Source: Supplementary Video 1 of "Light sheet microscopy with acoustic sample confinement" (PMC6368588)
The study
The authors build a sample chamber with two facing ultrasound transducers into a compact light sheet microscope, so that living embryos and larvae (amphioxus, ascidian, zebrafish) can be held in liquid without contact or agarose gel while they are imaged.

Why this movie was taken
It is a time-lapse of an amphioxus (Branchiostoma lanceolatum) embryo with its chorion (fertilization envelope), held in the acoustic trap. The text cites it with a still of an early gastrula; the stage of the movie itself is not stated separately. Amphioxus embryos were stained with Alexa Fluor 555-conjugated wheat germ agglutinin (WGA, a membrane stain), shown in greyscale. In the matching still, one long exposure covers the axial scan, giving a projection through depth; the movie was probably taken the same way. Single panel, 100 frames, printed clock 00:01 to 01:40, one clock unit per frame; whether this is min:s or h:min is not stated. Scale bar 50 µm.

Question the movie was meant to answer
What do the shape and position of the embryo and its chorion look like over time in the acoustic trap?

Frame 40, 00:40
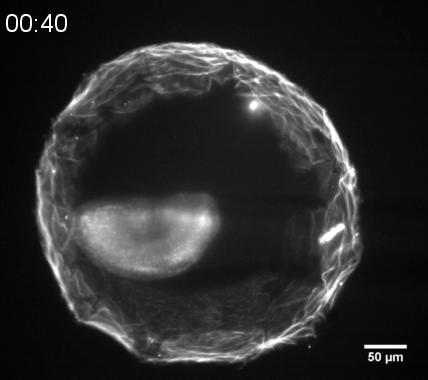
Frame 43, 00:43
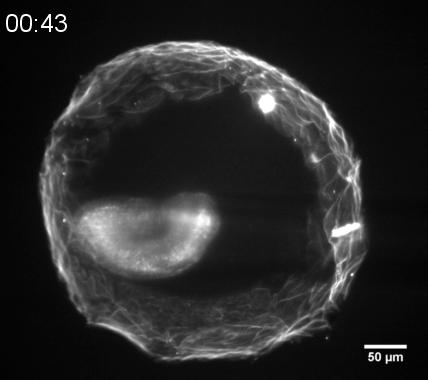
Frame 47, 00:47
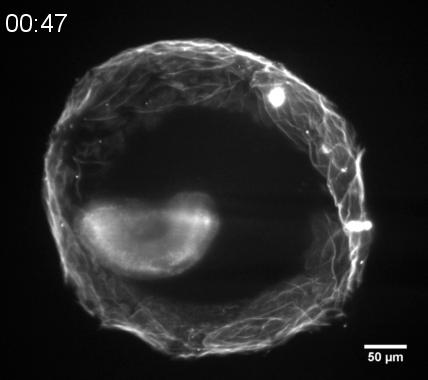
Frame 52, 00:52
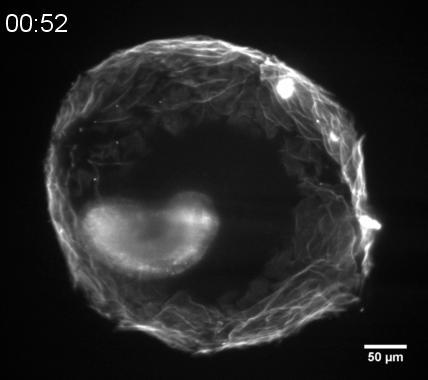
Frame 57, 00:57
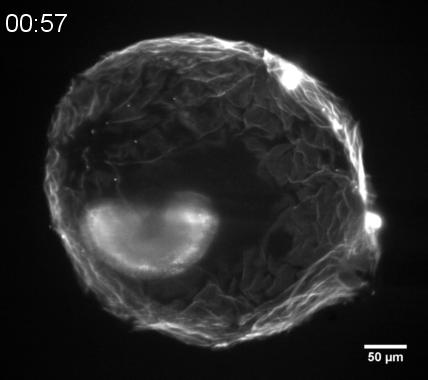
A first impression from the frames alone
The embryo fails to follow its shell, so something probably holds it; weak fluid coupling alone cannot explain this. Seen: chorion landmarks travel tens of micrometres one way (00:38-01:12) and back (01:17-01:40), while the embryo keeps its domed side and long axis in nearly the same direction. Known physics: at this size and speed, flow is viscous and inertia negligible. A torque-free body inside a closed, steadily turning, fluid-filled shell ends up turning with it, and spin-up across a few hundred micrometres of water-like fluid takes well under a second. Inference: the notes' reading that fluid couples the two weakly is incomplete. An external torque (acoustic, or gravity on an uneven mass) or active ciliary drive probably holds the embryo. Alternatively, the shell may deform and slide more than it rotates rigidly.

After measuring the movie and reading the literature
Sound trap holds the embryo; its shell turns
In a sound-wave trap the amphioxus embryo stays within about five degrees in the image plane while its egg envelope moves or turns around it; the authors already report this and explain it by the sound field holding the embryo and cilia turning the envelope, a cause that no movie here tests.

Amphioxus embryos develop inside a loose envelope and, once ciliated, normally turn inside it. The first reader saw the envelope move while the embryo stayed put, and argued that something must hold the embryo. No movie here has the sound off or the cilia blocked, so the cause cannot be tested; what follows separates what is seen from what is inferred.

Seen: in all 4 amphioxus movies, 5 of 5 embryos measured keep their angle within about 5 degrees in the image plane. What their shells do differs. In Video 4 the shell turns nearly two full times in 76 frames, and its spot pattern returns after 38 frames. In Video 3 the pattern returns once after 72 frames, but its edge shows little in-plane roll, so a turn about another axis is only inferred. In Video 2 the top and bottom of the shell move opposite ways by a few degrees; that is not a rigid roll in the image.

In the main movie the shell rolls while it also shifts about 30 pixels and moves in depth. Between frames 37 and 78 all 8 edge sectors turn the same way, but unevenly, by 15 to 36 degrees. The roll then stops. Only the shift runs back, which corrects the first reader. The embryo follows by up to 5 degrees, with about 1-2 degrees of error, and its outline becomes concave. It is nearly, not perfectly, held, and tilt out of the plane is not excluded.

Inferred: the transducers face each other along what should be the image's vertical axis. The short axis of 5 of 5 embryos lies along it, dome down in four and up in one. A sound trap would do this, since trapped samples align their minor axis with the stiffest direction, and gravity should not. Against this, the long axis also lies along the light path in every movie, so illumination may shape the flat edge, and display flips are possible. I put acoustic holding at 0.75.

The paper states both the observation and the explanation: fixed embryos, rotating chorions, held by the trap and driven by cilia. Fig. 2a is one still and plots no motion. The first reader's acoustic option is therefore the published one. What is left is numbers, and an undescribed limited roll and drift in a single embryo whose matching still is an early gastrula; its drive is unknown. Sound-off imaging with cilia blocked would decide. I score it low: seen, already reported, cause untested here.

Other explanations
1. Gravity on an uneven embryo. If image y is the transducer axis, it is horizontal in the lab, so gravity could not set the short axis along y. Mixed dome direction (4 down, 1 up) is weak support only, because display flips are unknown. 0.07.
2. Weak fluid coupling or inertia alone. Established physics gives spin-up well under a second at this size; Video 4 has many turns' worth of steady motion at fixed embryo angle. 0.03.
3. Shell only deforms or translates. For the main movie this is a large part: ~30 px out and back, depth shift, uneven sector roll (-15 to -36 deg). But 8 of 8 sectors share one sign. For Video 2 it cannot be excluded, since top and bottom move oppositely. Rejected for Video 4 only.
4. Embryo turns out of plane or about image y, unseen in projection. Not excluded in any movie; concave outline in the main movie is in its favour. 0.35 as an added motion.
5. Contact or adhesion between embryo and shell. It would make them move together; against it in Video 4, but could explain the embryo's few degrees of following in the main movie. Untested.
6. Cilia alone balancing the drag, no outside torque. The paper says a free embryo normally turns inside its shell; not tested here. 0.1.
7. Acoustic streaming or pump flow turns the shell. The paper says streaming is minimised on axis. Plausible for the main movie (~0.45), less for Video 4 (~0.15).

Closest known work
Nearest, opened by passages: PMC6368588 (source). Same finding and same cause proposed. Left as new: only numbers (roll per frame, embryo angle limits) and the limited roll-and-shift of Video 1.
PMC10944478 (opened by passages): ultrasound restoring torque orients zebrafish larvae and spheroids, minor axis along the steepest trap stiffness. Same physics; no shell turning around a held embryo in the passages read.
PMC10784511 (opened by passages): radiation torque aligns particles, but in travelling waves and with the major axis along propagation, so the alignment direction differs; general support only.
Not opened: PMC4559763 (levitated zebrafish embryos) and PMC4814581 (bubble-driven rotation).

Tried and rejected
- Fixed-threshold embryo masks, mask angles at frames 53-77 (-4 to -10 deg) and cumulative embryo flow (-12 to -14 deg) read more embryo turning than registration. I judge them contaminated by shell folds, but they go against a fixed embryo.
- First Video 2 embryo angles (-15 deg at the start) came from poor masks; registration gives within 1 deg for both embryos.
- Video 3 circle fit unstable (radius 141-160); the fixed-circle sectors disagree with it (-1.5 to -38 against +48), so no in-plane rate is claimed.
- Video 4 bead track jumped to the embryo edge; by eye the bead stays near the embryo, not used as evidence on fluid.
- Patch shifts for the second Video 4 shell gave inconsistent medians, so opposite spinning was not confirmed.
- First total-variation flow run gave a picture but no numbers.
- Bright blob and rod tracks fade and leave the window.
- Searches found no closer open paper.

